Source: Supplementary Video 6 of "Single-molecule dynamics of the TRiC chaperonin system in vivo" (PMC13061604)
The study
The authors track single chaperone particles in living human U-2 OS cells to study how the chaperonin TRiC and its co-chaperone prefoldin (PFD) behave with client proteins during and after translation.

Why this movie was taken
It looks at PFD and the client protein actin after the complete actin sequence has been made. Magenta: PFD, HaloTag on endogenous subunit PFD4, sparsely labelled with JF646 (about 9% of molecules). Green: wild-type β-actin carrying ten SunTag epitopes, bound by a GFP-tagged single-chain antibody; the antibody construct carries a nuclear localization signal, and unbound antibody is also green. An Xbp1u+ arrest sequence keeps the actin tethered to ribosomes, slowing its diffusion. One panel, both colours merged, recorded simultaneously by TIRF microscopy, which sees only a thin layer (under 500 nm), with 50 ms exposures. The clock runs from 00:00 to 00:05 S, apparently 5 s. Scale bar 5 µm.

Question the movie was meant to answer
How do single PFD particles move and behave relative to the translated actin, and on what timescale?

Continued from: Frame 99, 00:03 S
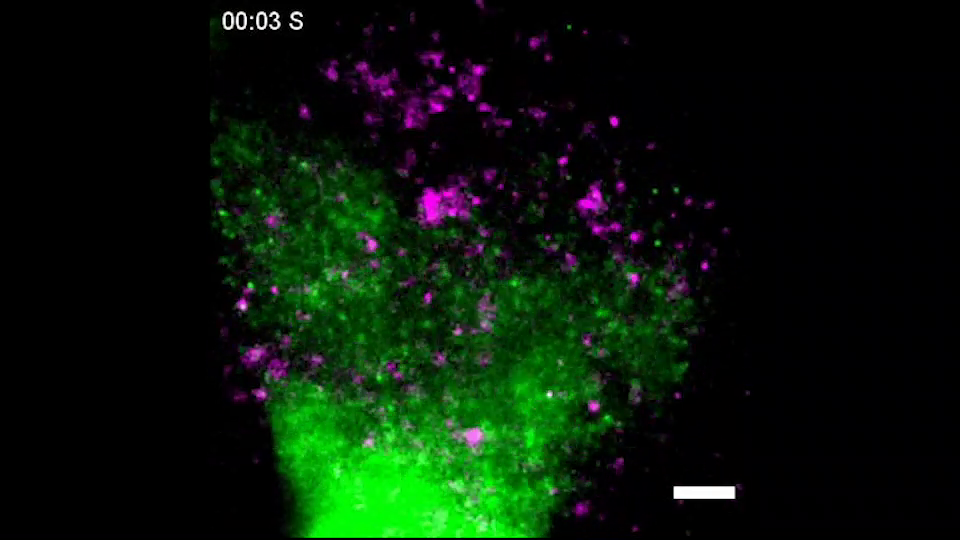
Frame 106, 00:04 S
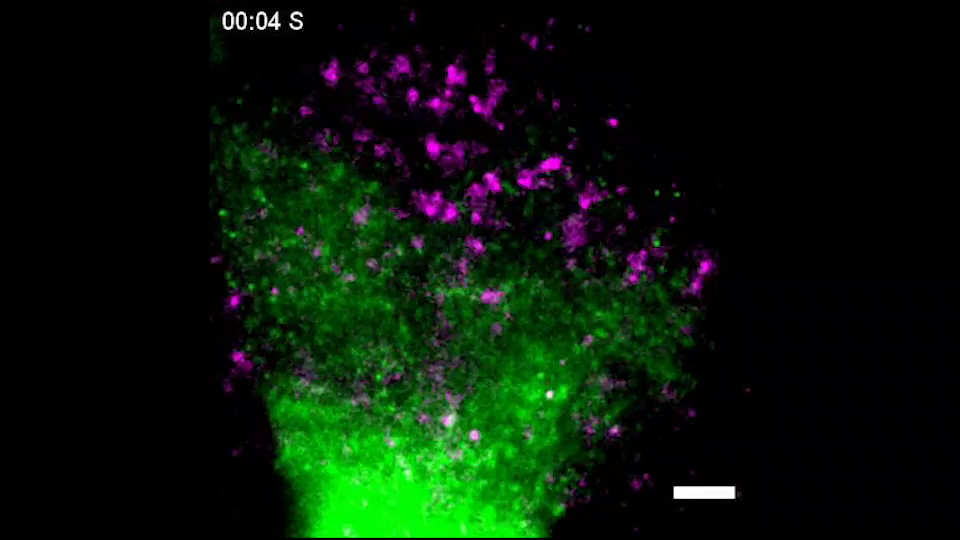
Mobile PFD clears and refills the pocket beside the antibody-rich margin, supporting the earlier reading of traffic over assembly. The dense crowd holds briefly, scatters almost at once, gathers again into a loose band, then splits into separate groups spread through the outer zone.

Retained PFD ignores this turnover. The spot near the bright base keeps its place, though it shrinks as surrounding PFD leaves, and the compact one on the lateral side barely changes. The lateral one, with its own antibody punctum, remains the stronger candidate for a long actin visit. Holders at the upper margin and lateral edge also stay without clear antibody, probably on endogenous clients or other slow structures.

At the far edge, the returned PFD parts from the antibody signal within a few exposures. A PFD about half a micrometre farther out, without obvious antibody, then stays nearby; it may be the same particle released from actin or a different one. Near the bright base, another dual-signal spot appears for a few exposures and is lost, perhaps a short contact, though bright antibody haze could create it. The lateral antibody puncta still gain no lasting PFD.

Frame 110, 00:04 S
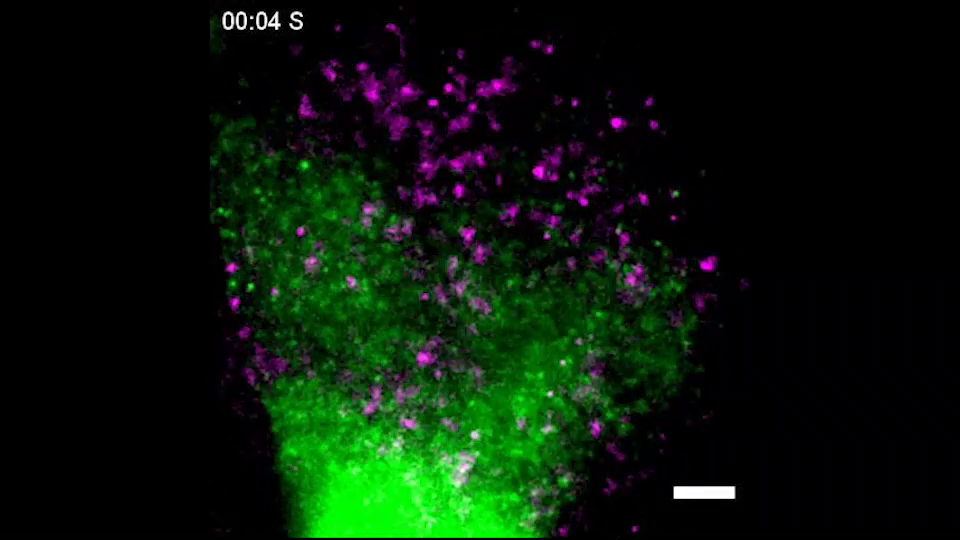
PFD turnover continues around a small set of bound particles. Groups beside the antibody-rich margin break up within one or two exposures, and by the end mobile PFD is spread across the outer zone in small spots and loose strings, supporting traffic over assembly.

Both long-lived dual-signal spots keep their places. The one near the bright base loses apparent PFD signal, perhaps through fluctuation or partial exit from the layer. Two PFDs in antibody-rich cytoplasm near the opposite edge also hold, but haze hides whether actin is their partner. In the outer zone, a small holder dims and recovers in place; an upper-margin holder brightens and shifts about 0.3 µm, as if its anchor moves slowly.

At the lower flank of the bright base, a PFD overlapping antibody signal appears for two exposures, shifts slightly and is lost: a brief contact with actin, or passing PFD over bright antibody. One of the paired lateral antibody puncta disappears without gaining a lasting PFD.

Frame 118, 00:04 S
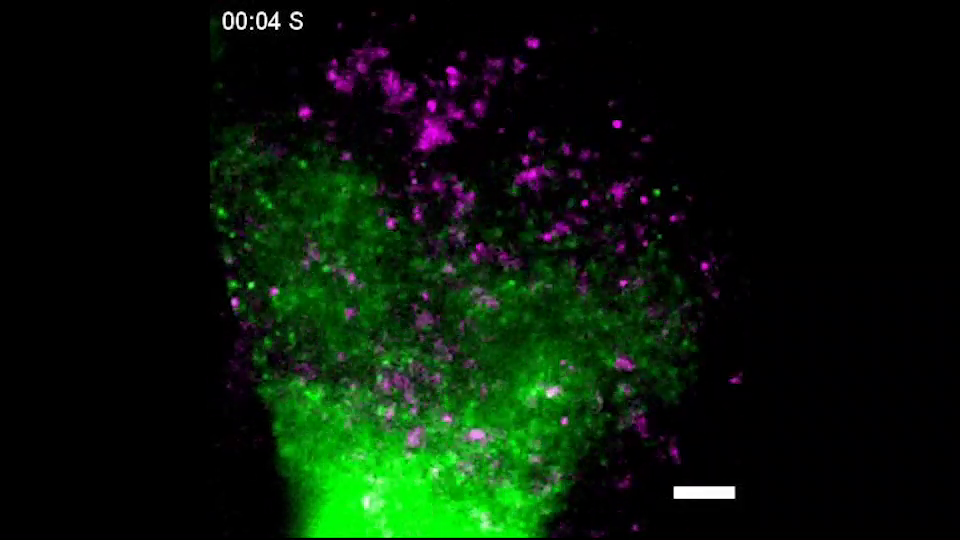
PFD stays bound at several sites while its mobile pool keeps rearranging. Both long-lived dual-signal spots, near the bright base and on the lateral side of the antibody-rich cytoplasm, remain in place. The lateral one briefly elongates, returns to a compact spot, then broadens again at the end. A second PFD probably comes close without displacing the first, although local crowding could look the same.

At the edge opposite the lateral side, another held PFD overlaps antibody signal more clearly late on, making it a weaker candidate actin visit. The upper-margin holder dims sharply and recovers in place, so that dimming was not release. The lateral-edge PFD also holds.

In the outer zone, mobile PFD scatters, gathers into the familiar column, becomes a slanted band, then a patch about 2.5 µm wide, again probably traffic through a recurrent pocket.

The missing lateral antibody punctum reappears in its former place, so its earlier disappearance was probably temporary; neither member of the pair gains lasting PFD.

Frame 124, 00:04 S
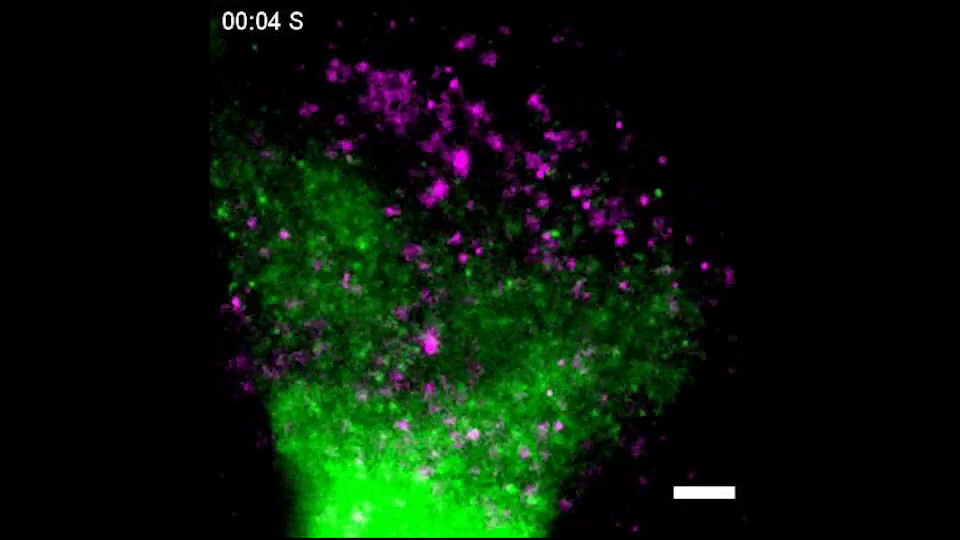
PFD bound at the best candidate actin site again outlasts a possible neighbour. The lateral dual-signal spot loses its broad outline at once and stays compact and fixed, smaller by the end, so any second PFD came and went without displacing it. The one near the bright base is still present, but surrounding PFD blurs its outline. The PFD at the edge opposite the lateral side also holds, but another in the antibody-rich cytoplasm just inside that edge, in place for about four seconds, fades and is lost, through release, bleaching or exit from the layer.

At the upper border of the antibody-rich cytoplasm, another PFD stays trackable while creeping nearly 1 µm outward, far slower than the mobile pool; it is probably riding a slow partner, though antibody overlap is unclear. In central antibody-rich cytoplasm, a PFD signal appears midway, shifts, then brightens, possibly capture or several molecules converging.

In the outer zone, the column strings out and breaks up, while a loose patch near the upper margin persists with changing texture. Two bright groups form late, but still move. One of the paired lateral antibody puncta is lost again.

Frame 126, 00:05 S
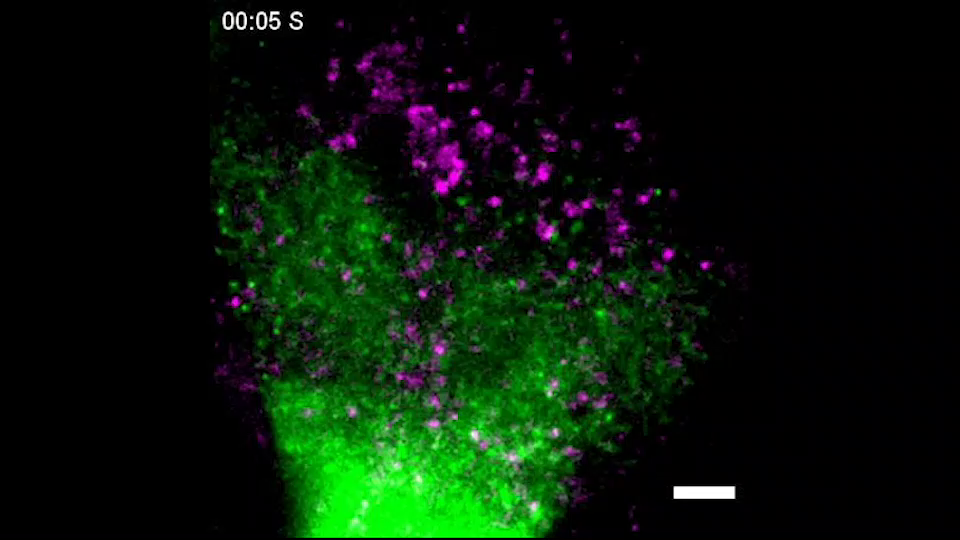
PFD keeps both timescales to the end of the movie: the mobile pool rearranges within an exposure or two, while a few particles stay bound. The two long holds near the bright base remain, though only the lateral one sits on a distinct antibody punctum. The PFD nearer the base holds its place with another appearing beside it, and the lateral one gains close PFD signal again. Held PFDs also persist at both edges, and one at the lateral antibody-rich margin barely moves.

Other retention fails. A compact PFD near the upper margin, probably the earlier holder, brightens and is then lost as looser signal appears beside it. The bright central PFD signal shrinks to a small spot about 0.8 µm away, favouring converging molecules over stable capture.

In the outer zone, the two bright groups rejoin as a column while the upper patch thins, again probably traffic. The visible lateral antibody punctum never gains lasting PFD. Seconds-long holds therefore coexist with brief contacts, but dye loss, exit from the layer and antibody haze prevent this movie alone from giving a true PFD–actin residence time.

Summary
Prefoldin (PFD) is an ATP-independent holdase known from other work to bind unfinished chains and pass them to TRiC (PMC8801880). Here Xbp1u+ holds full-length actin on slow ribosomes, so a PFD that binds it should stop diffusing. PFD showed two behaviours from the first clock second to the last. Most spots were mobile: only about a quarter could be found again within 0.25 µm one exposure later, and their crowds in the antibody-poor outer zone formed and dispersed within an exposure or two, probably as traffic. A minority, about a tenth after several seconds, stayed put, and roughly ten positions carried PFD from 00:00 to 00:05. Near the bright base two such spots were present in every exposure, but only the one on the lateral side sat on a distinct antibody punctum; the other lay in haze. The clearest visit was at the far edge: PFD joined an antibody punctum already there just before 00:02, stayed about 1.1 s and was lost around 00:03 while the antibody remained. PFD appeared there again about 0.6 s later for roughly 0.3 s.

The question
Partly. Most PFD moves too fast to follow, while a few particles become nearly immobile, some with antibody signal as expected for binding tethered actin. Candidate associations last a few exposures (up to a few hundred milliseconds), about a second (the far edge, where arrival and loss are both seen), or the full 5 s (the lateral spot near the base). The briefest are hard to separate from chance crossings. The movie cannot give a true residence time. Total PFD signal stayed level, but a single dye can still bleach or blink: some holders vanished for 0.2 to 1.1 s and PFD came back at the same place. The 5 s length truncates long holds, free antibody blurs actin identity, and about 91% of PFD is invisible. It shows no TRiC handover.

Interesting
1. PFD may visit the same actin more than once. The far-edge antibody punctum gained, lost and regained PFD within about 0.4 µm, and a companion close-up from this study shows PFD signal coming and going on translated actin. Confidence is moderate, since dye blinking or a second actin nearby could mimic it. Test: label PFD in two colours and look for alternation on one actin.

2. PFD holds for seconds without visible reporter actin. Lateral-edge and upper-margin spots last the whole movie. Endogenous clients or ribosomes could anchor them, but so could label stuck to the coverslip; similar fixed spots occur in the study's PFD–mRNA and PFD–ribosome movies. Confidence is high for persistence, low for partner. Test: release nascent chains with puromycin, and image free HaloTag as a control.

3. Some held PFDs creep. One near the lateral margin moves about 1.7 µm in 2.2 s, and a small one beside the lateral dual-signal spot about 0.4 µm over the movie, while several fixed holders shift by about 0.1 µm or less, so stage drift is not the cause. They may ride a polysome or cytoskeletal anchor. Confidence is moderate, because identity in crowds is inferred. Test: track with labelled ribosomes, with and without depolymerizing actin or microtubules.

